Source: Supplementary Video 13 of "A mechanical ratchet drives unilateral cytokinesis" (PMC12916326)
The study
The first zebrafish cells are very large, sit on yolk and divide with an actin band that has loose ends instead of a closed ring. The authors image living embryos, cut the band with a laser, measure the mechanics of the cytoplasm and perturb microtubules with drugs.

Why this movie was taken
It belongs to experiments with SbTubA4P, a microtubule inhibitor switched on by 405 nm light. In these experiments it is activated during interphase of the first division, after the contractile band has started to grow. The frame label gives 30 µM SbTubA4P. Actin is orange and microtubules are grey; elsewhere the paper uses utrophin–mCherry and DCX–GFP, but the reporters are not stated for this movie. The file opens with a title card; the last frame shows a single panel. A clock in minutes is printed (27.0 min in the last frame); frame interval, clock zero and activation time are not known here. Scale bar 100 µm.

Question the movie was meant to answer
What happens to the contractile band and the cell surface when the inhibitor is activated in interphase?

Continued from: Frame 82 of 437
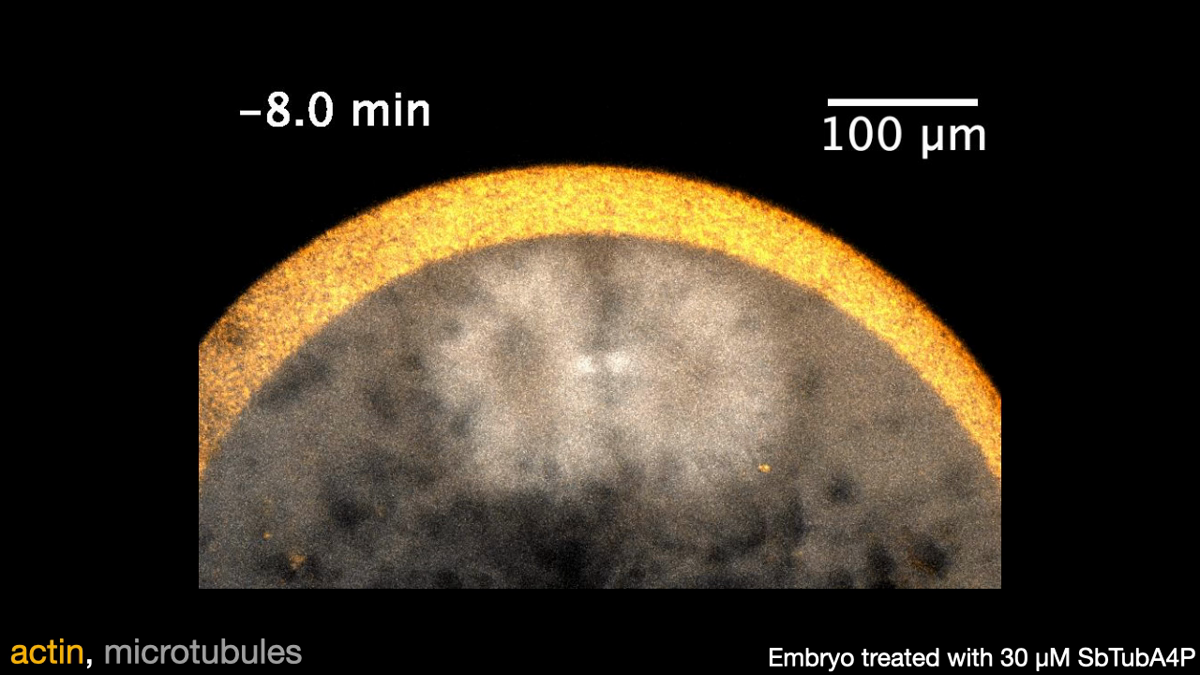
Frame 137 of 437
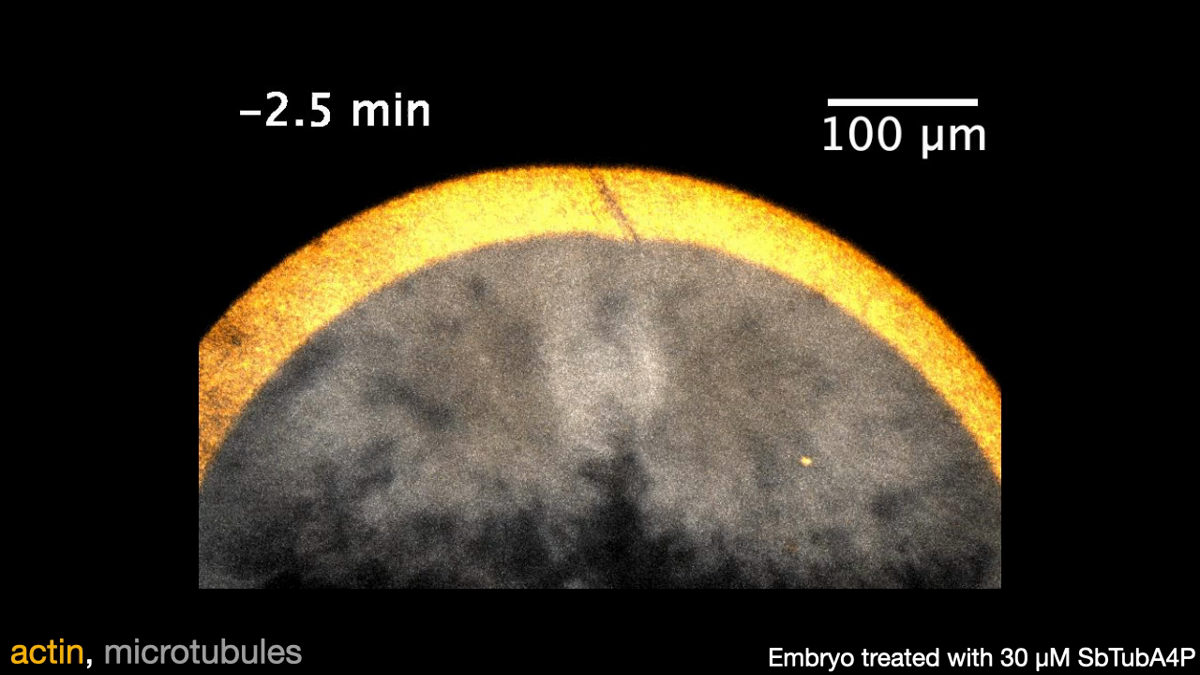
The asters now fill most of the blastodisc in view, and the first division is marking its cleavage line at the surface. From −8.0 to about −3.5 min their outer fronts keep advancing at roughly 20 µm/min. An actin speck drifts about 27 µm away from the midplane, mostly before −6 min, so cytoplasm is probably carried outward while the asters expand. Both asters thin near their centres, leaving microtubules densest where they meet, while granule-rich cytoplasm forms a wedge between them from below.

At −4.0 min a short actin-poor line appears at the inner edge of the rim above this boundary, and it lengthens across most of the rim by −3.0 min. The rim is probably the domed cell surface seen obliquely. The outline stays unindented, so the line is better read as a strip where cortical actin clears beside the assembling band than as a groove; in medaka, too, the furrow ingresses where F-actin has cleared (PMC13640693). The band itself is not resolved.

The two compact bodies keep fading and draw together, from about 23 to 11 µm apart by −3.5 min. Reforming daughter nuclei should move apart, so central-spindle remnants are more likely. With widespread microtubules, inhibition is still not evident.

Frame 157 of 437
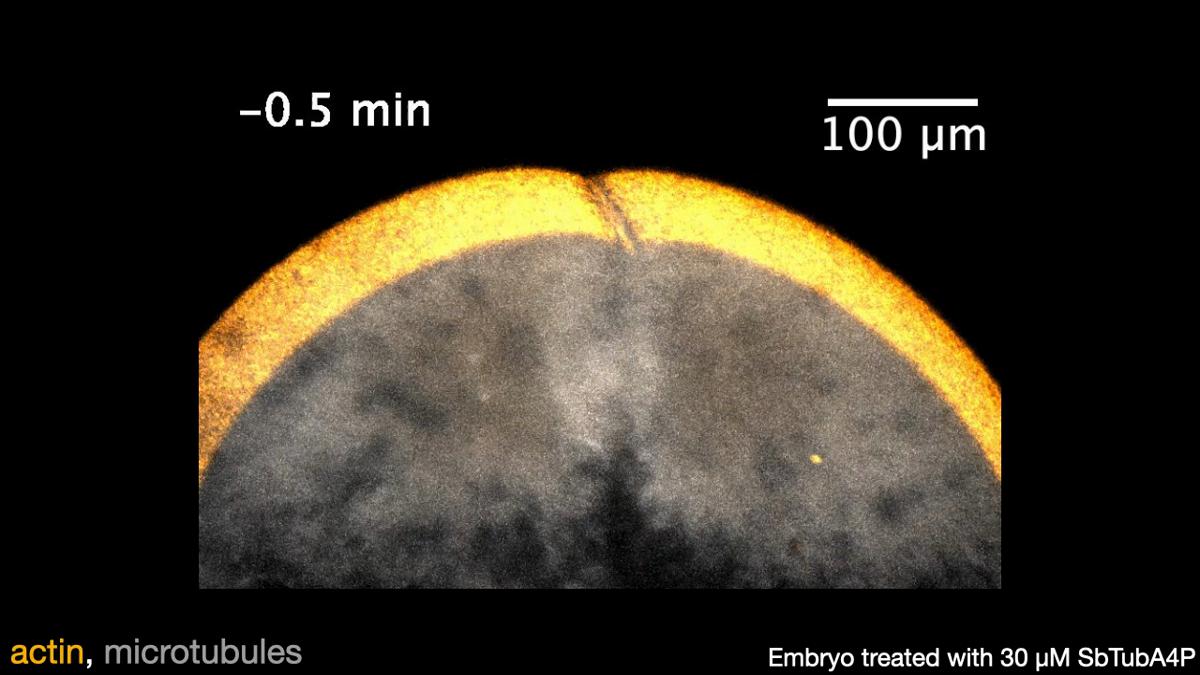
The first cleavage furrow is now actively ingressing while the asters still fill the cytoplasm. Between −2.5 and −0.5 min the actin-poor strip above the aster boundary roughly doubles in width. The cell outline, first nicked at −2.0 min, becomes a clear notch about 7 µm deep, at roughly 2.5 µm/min. From −1.5 min an actin strand stands out between two darker lines within the strip, its lower tip reaching slightly past the rim's inner border. The strand is probably the contractile band pulling the surface inward: in other embryos of this study the band also lies between two flanks cleared of actin. A folded furrow wall could look similar, and the very bright rim hides any enrichment.

Microtubules remain densest between the asters, with only a slight softening of that zone's edges. The actin speck still creeps outward at about 3–4 µm/min, no slower than in the previous few minutes, so flow away from the midplane has not stopped as aster growth nears its limit. With no clear microtubule loss, this gives an early ingression baseline against which faster sinking can be judged.

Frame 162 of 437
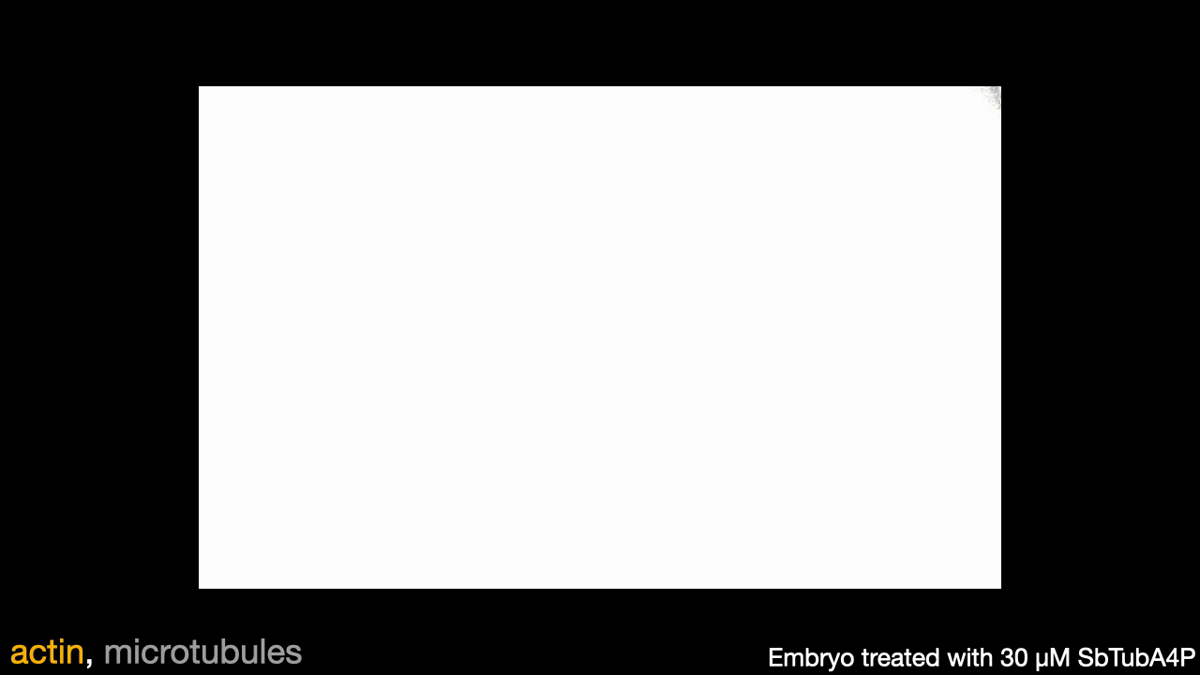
The inhibitor is probably being switched on now, with the first furrow already ingressing and the asters still filling the cytoplasm. The whole imaged field saturates except for a trace at one corner, as expected if the 405 nm activation light floods the detector, so this is not a burst of actin or microtubule signal. The saturation also hides the clock, but the last reading was −0.5 min and time points come every 0.5 min, so this is time zero, and zero probably marks activation.

In other work, 405 nm light flips SBTubA4P from its inactive form into one that binds tubulin and blocks polymerisation; microtubule growth could be filmed in treated cells until the light pulse, then stopped at once (PMC11892682). That would explain why the asters grew normally until now.

The embryo itself is hidden, so no microtubule loss or furrow response can be claimed yet. The −0.5 min state is the reference: a notch about 7 µm deep, and microtubules densest between the asters.

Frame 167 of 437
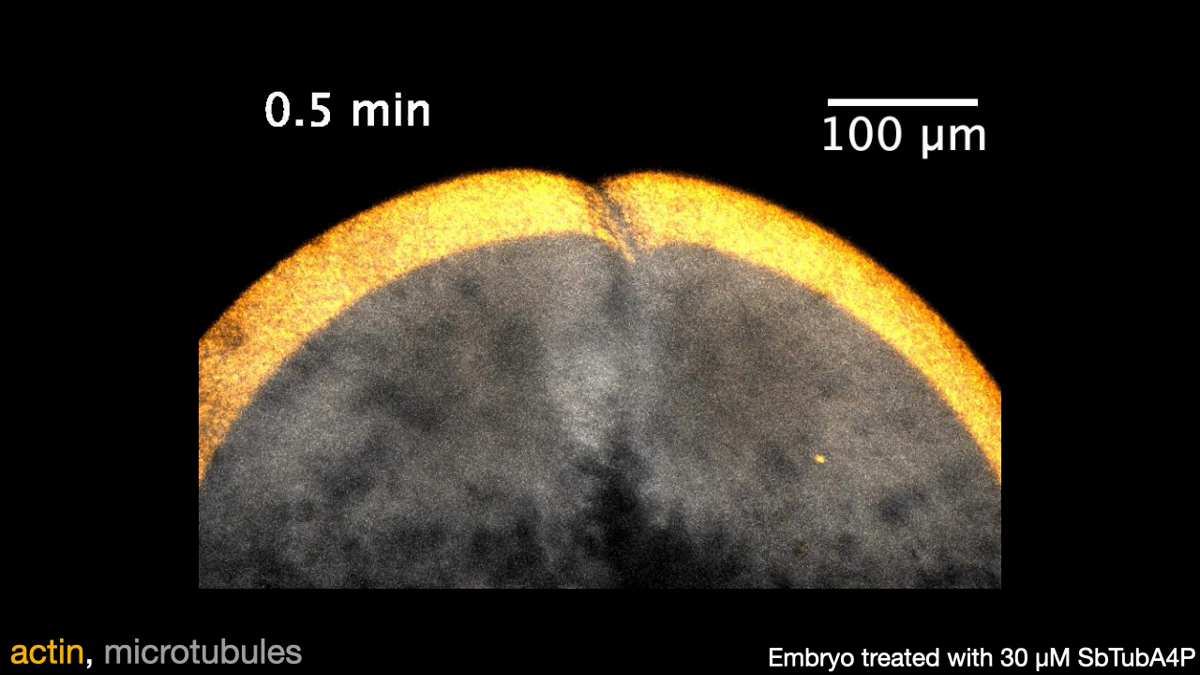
The furrow has come through the flash still ingressing, and the asters have not collapsed. At 0.5 min the notch is about 11 µm deep, against 7 µm at −0.5 min. That is about 4 µm/min, only slightly above the 2.5 µm/min at which it formed, so no acceleration can be claimed yet. The actin strand still runs unbroken down the groove, its tip roughly 10 µm past the rim's inner border, with no sign of slipping or recoil. The embryo's return just after zero supports the whiteout being the 405 nm activation and the clock zero.

Microtubule signal remains strongest between the asters, and the granule-rich wedge still sits below. Elsewhere it looks like a fairly even haze, about a tenth dimmer than before the flash, which could be early disassembly, bleaching by the flash or just unresolved microtubules. If the reporter is DCX–GFP, released protein would stay in the cytoplasm, so loss of aster pattern should be more telling than overall dimming. The inhibitor has probably had too little time to clear such large asters.

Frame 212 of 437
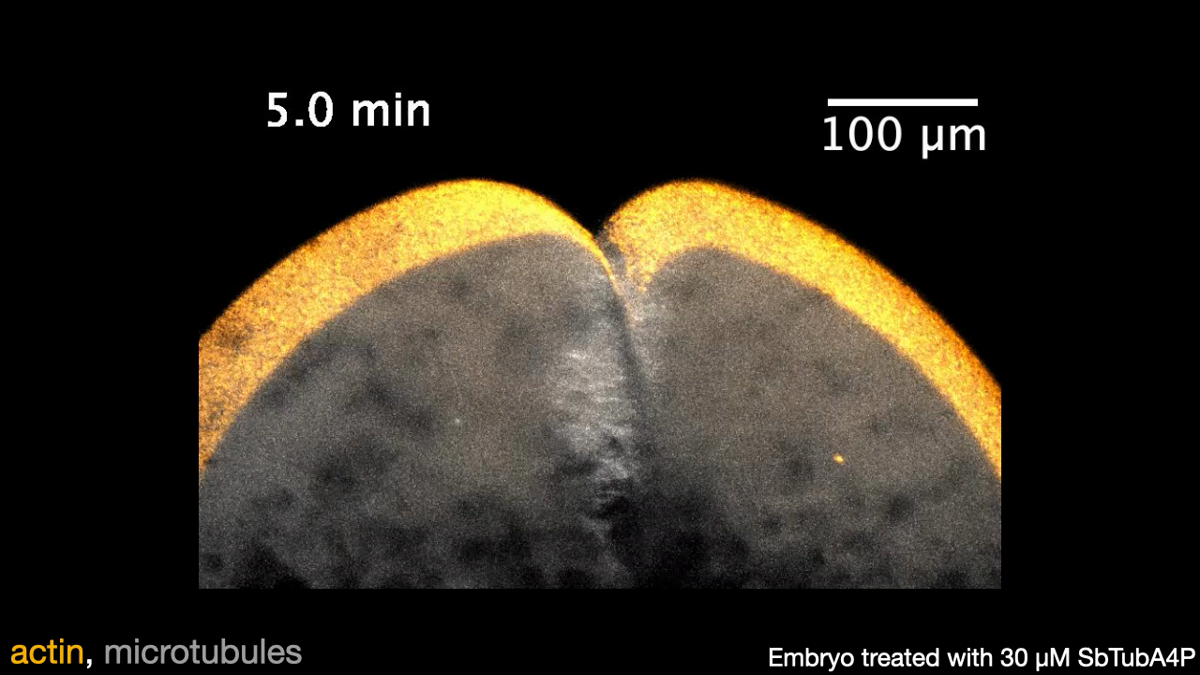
The furrow is now sinking faster while the fine aster network dissolves, as expected if astral microtubules resist band ingression. The notch deepens only from about 11 to 16 µm by 2.0 min, then speeds up to about 8 µm/min and reaches 38 µm by 5.0 min. The actin-rich furrow tip moves faster still, sinking roughly 39 µm between 2.0 and 5.0 min, about 13 µm/min. The strand stays continuous and the flanks round into two lobes, so the band shows no recoil. In an embryo filmed without the drug in the same study, the tip sinks at only about 3 µm/min while asters persist, and speeds up to about 8 µm/min only in mitosis, so normal interphase acceleration is an unlikely explanation, though this compares single embryos.

Outside the midplane, microtubule signal evens out into smooth haze, probably released reporter. Between the asters it instead resolves into wavy bundles crossing the division plane, visible from about 1.5 min and distinct by 3.5 min. They are probably stable overlapping bundles, perhaps the furrow microtubule array, whose microtubules also lie perpendicular to the cleavage plane (PMC2686166). Dynamic microtubules should be depleted first. The bundles could still help anchor the band. A dark line extending from the furrow beside them may mark the future boundary between the daughters.

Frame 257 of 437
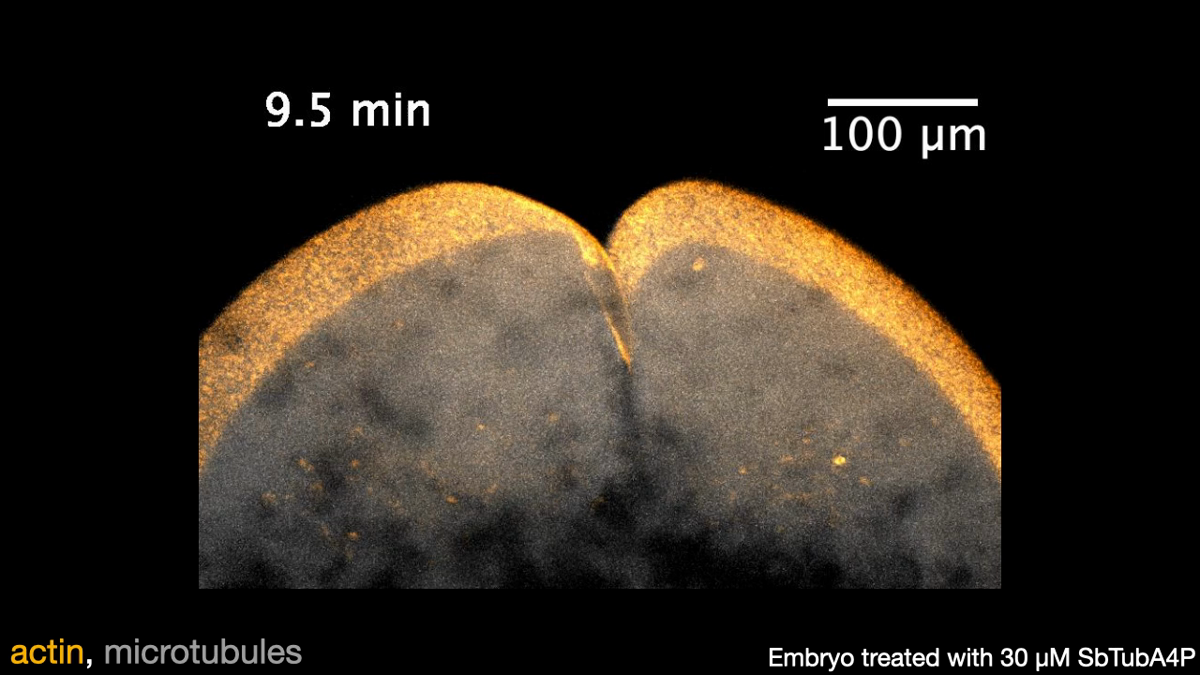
The drug-treated cell has now lost its last visible microtubule array, yet the band keeps ingressing. The midplane bundles persist to about 6.5 min, fade from 7.0 min beginning nearest the furrow, leave a deep remnant at 8.0 min and are gone by 9.5 min.

The outer notch deepens from 38 to about 46 µm at 7.0 min and then eases back to 43 µm, while the actin-rich furrow tip keeps descending, by roughly 28 µm. That is about 6 µm/min, half its earlier speed. The band is probably now beneath the apposed walls, so the notch no longer tracks it. By 9.5 min bright actin lines converge at this tip with no visible recoil, so the bundles are not needed to hold the band at this moment.

The cell is probably entering its next mitosis. Cortical actin signal dims from about 5.5 min, and from 8.0 min actin puncta multiply above the granule-rich cytoplasm, roughly 12 min after the cleavage line appeared. In an embryo filmed without the drug in the same study, the same dimming and puncta come about 12 min after its band, just before spindles appear. The bundles' loss may therefore reflect mitosis as well as the drug.

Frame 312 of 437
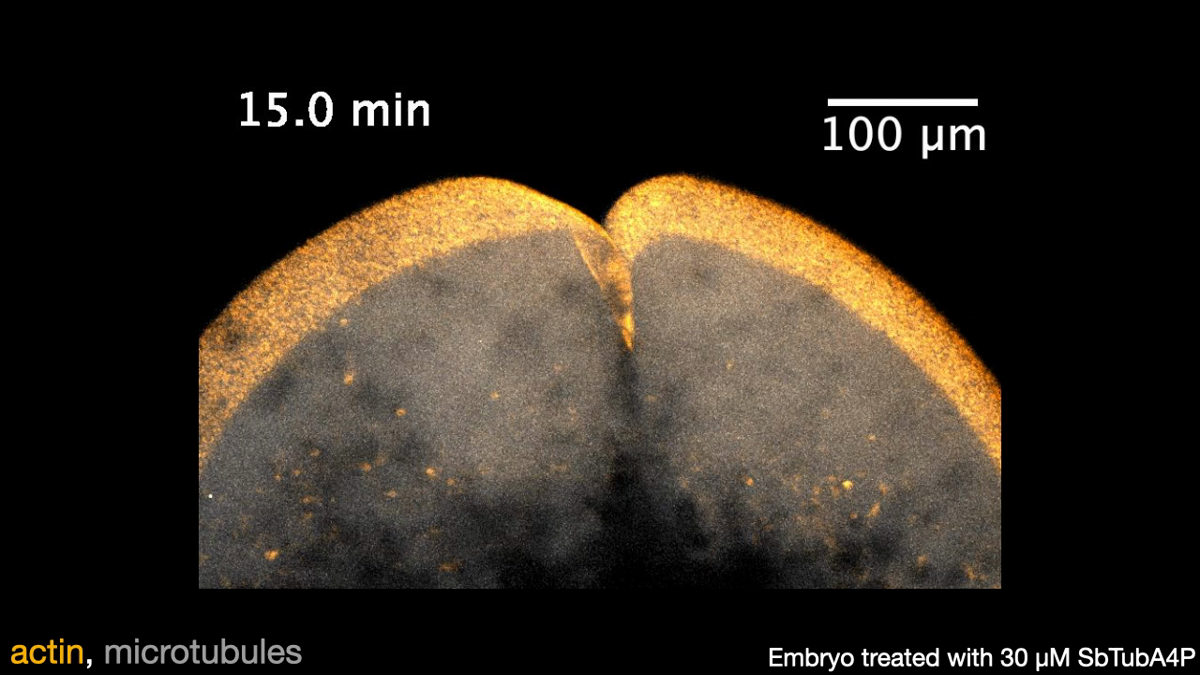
The furrow stops ingressing and begins to retreat, so the band can sink without microtubules but apparently cannot hold its gain. The actin-rich tip moves about 8 µm deeper by 10.5 min, roughly holds until 12 min, then rises about 20 µm by 15.0 min, fastest in the last minute. The outer notch also shallows, from about 43 to 33 µm, making a simple focus shift less likely.

The cytoplasm stays a smooth microtubule haze, with no new bundles or asters. Actin at the tip spreads from thin converging lines into a broader, uneven wedge, as if the band slackens or its folded walls open. Probably it has lost the support that keeps it from slipping back.

The cell cycle is an alternative cause: in an embryo filmed without the drug in the same study the furrow also slips back, but only once its mitotic actin puncta have gone. Here the puncta stay abundant throughout, so the retreat starts before mitotic exit is evident. Reduced contractility is another possibility, as is poor furrow sealing, since furrow microtubules have been suggested to direct membrane addition between the daughters (PMC2686166).

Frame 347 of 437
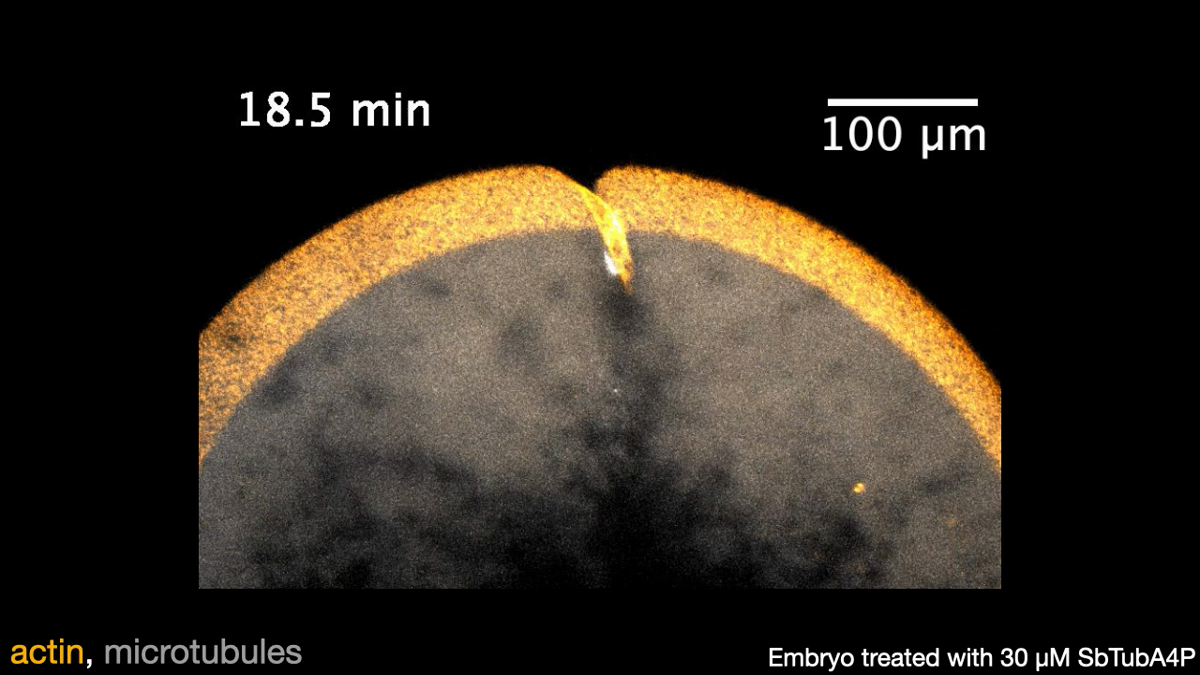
The furrow is now in clear regression, and the two nascent daughters are merging back toward a single dome. From 15.0 to 18.5 min the furrow tip rises nearly 40 µm, at about 11 µm/min and slightly faster in the last minute, while the outer notch shallows from about 33 to 16 µm and its shoulders draw together. The actin puncta fall from about 28 to 3 by 17.5 min, so the cell is probably leaving mitosis. An embryo filmed without the drug in the same study gives back only about 14 µm at this stage and then holds, as interphase asters return. Here no asters return and the retreat runs on, consistent with a band that has lost its anchorage in the cytoplasm.

The actin wedge narrows and brightens as it rises, so my picture of opening walls no longer fits. Wholesale actin loss also seems unlikely as the cause, though compacted membrane folds could brighten without added tension.

From about 16.5–17.0 min, microtubule-reporter signal reappears beside the tip and intensifies into a compact patch. Microtubules may be regrowing as mitosis ends or inhibition wanes; in cultured cells growth recovers within minutes of one light pulse (PMC11892682). Gathered or aggregated reporter is equally possible.

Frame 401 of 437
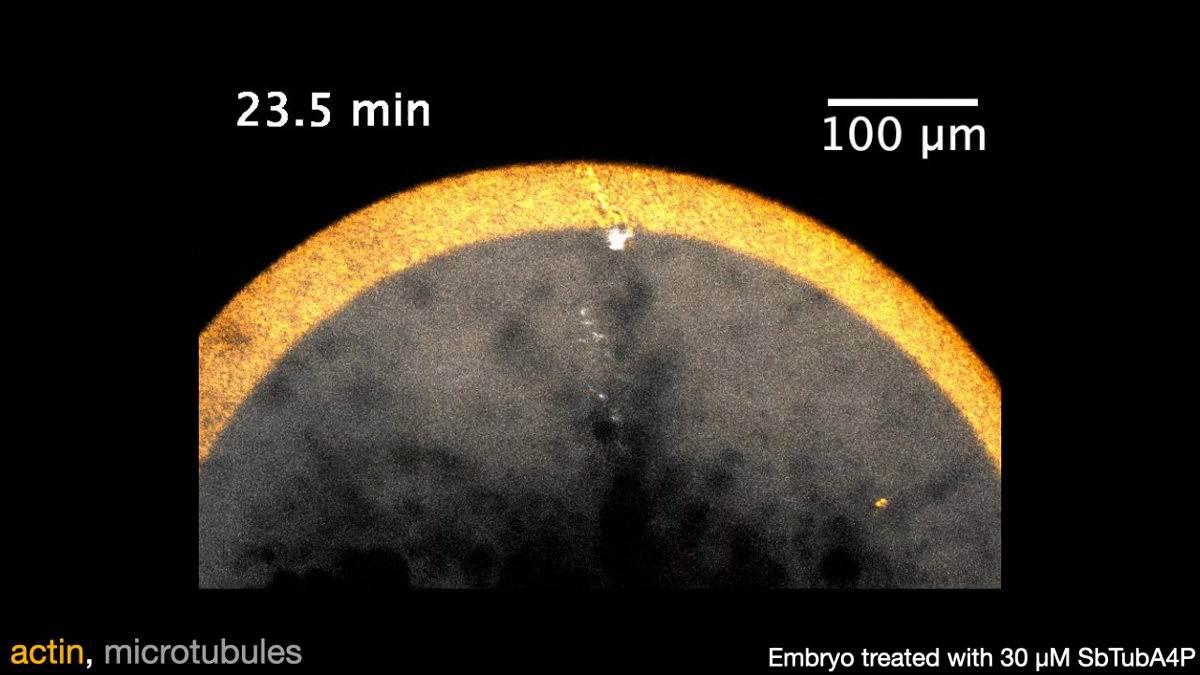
The first division has failed: the surface springs back until the furrow is erased, leaving one continuous dome in this view. The notch, about 16 µm deep at 18.5 min, is only a nick by 20.0 min and gone by 21.0 min. The furrow tip rises roughly 18 µm in the first 1.5 min, then slows sharply near the dome's surface, as expected of a fold relaxing toward its resting shape.

Band actin outlasts the furrow as a line across the rim, but from 21.0 min it thins into beads. The band is probably losing tension and disassembling, though unfolding membrane would also dilute its signal.

Microtubule-reporter specks, distinct from 20.0 min, strengthen until about 21–22 min and barely move. They lie where the midplane bundles had been, so they could be microtubules regrowing from bundle remnants, or reporter aggregates. The patch at the retracted tip stays compact, without radiating fibres, so any regrowth is limited. No asters or spindles appear, so nothing visible could re-anchor the band. The dark midplane zone persists, so surface recovery has not fully remixed the cytoplasm.

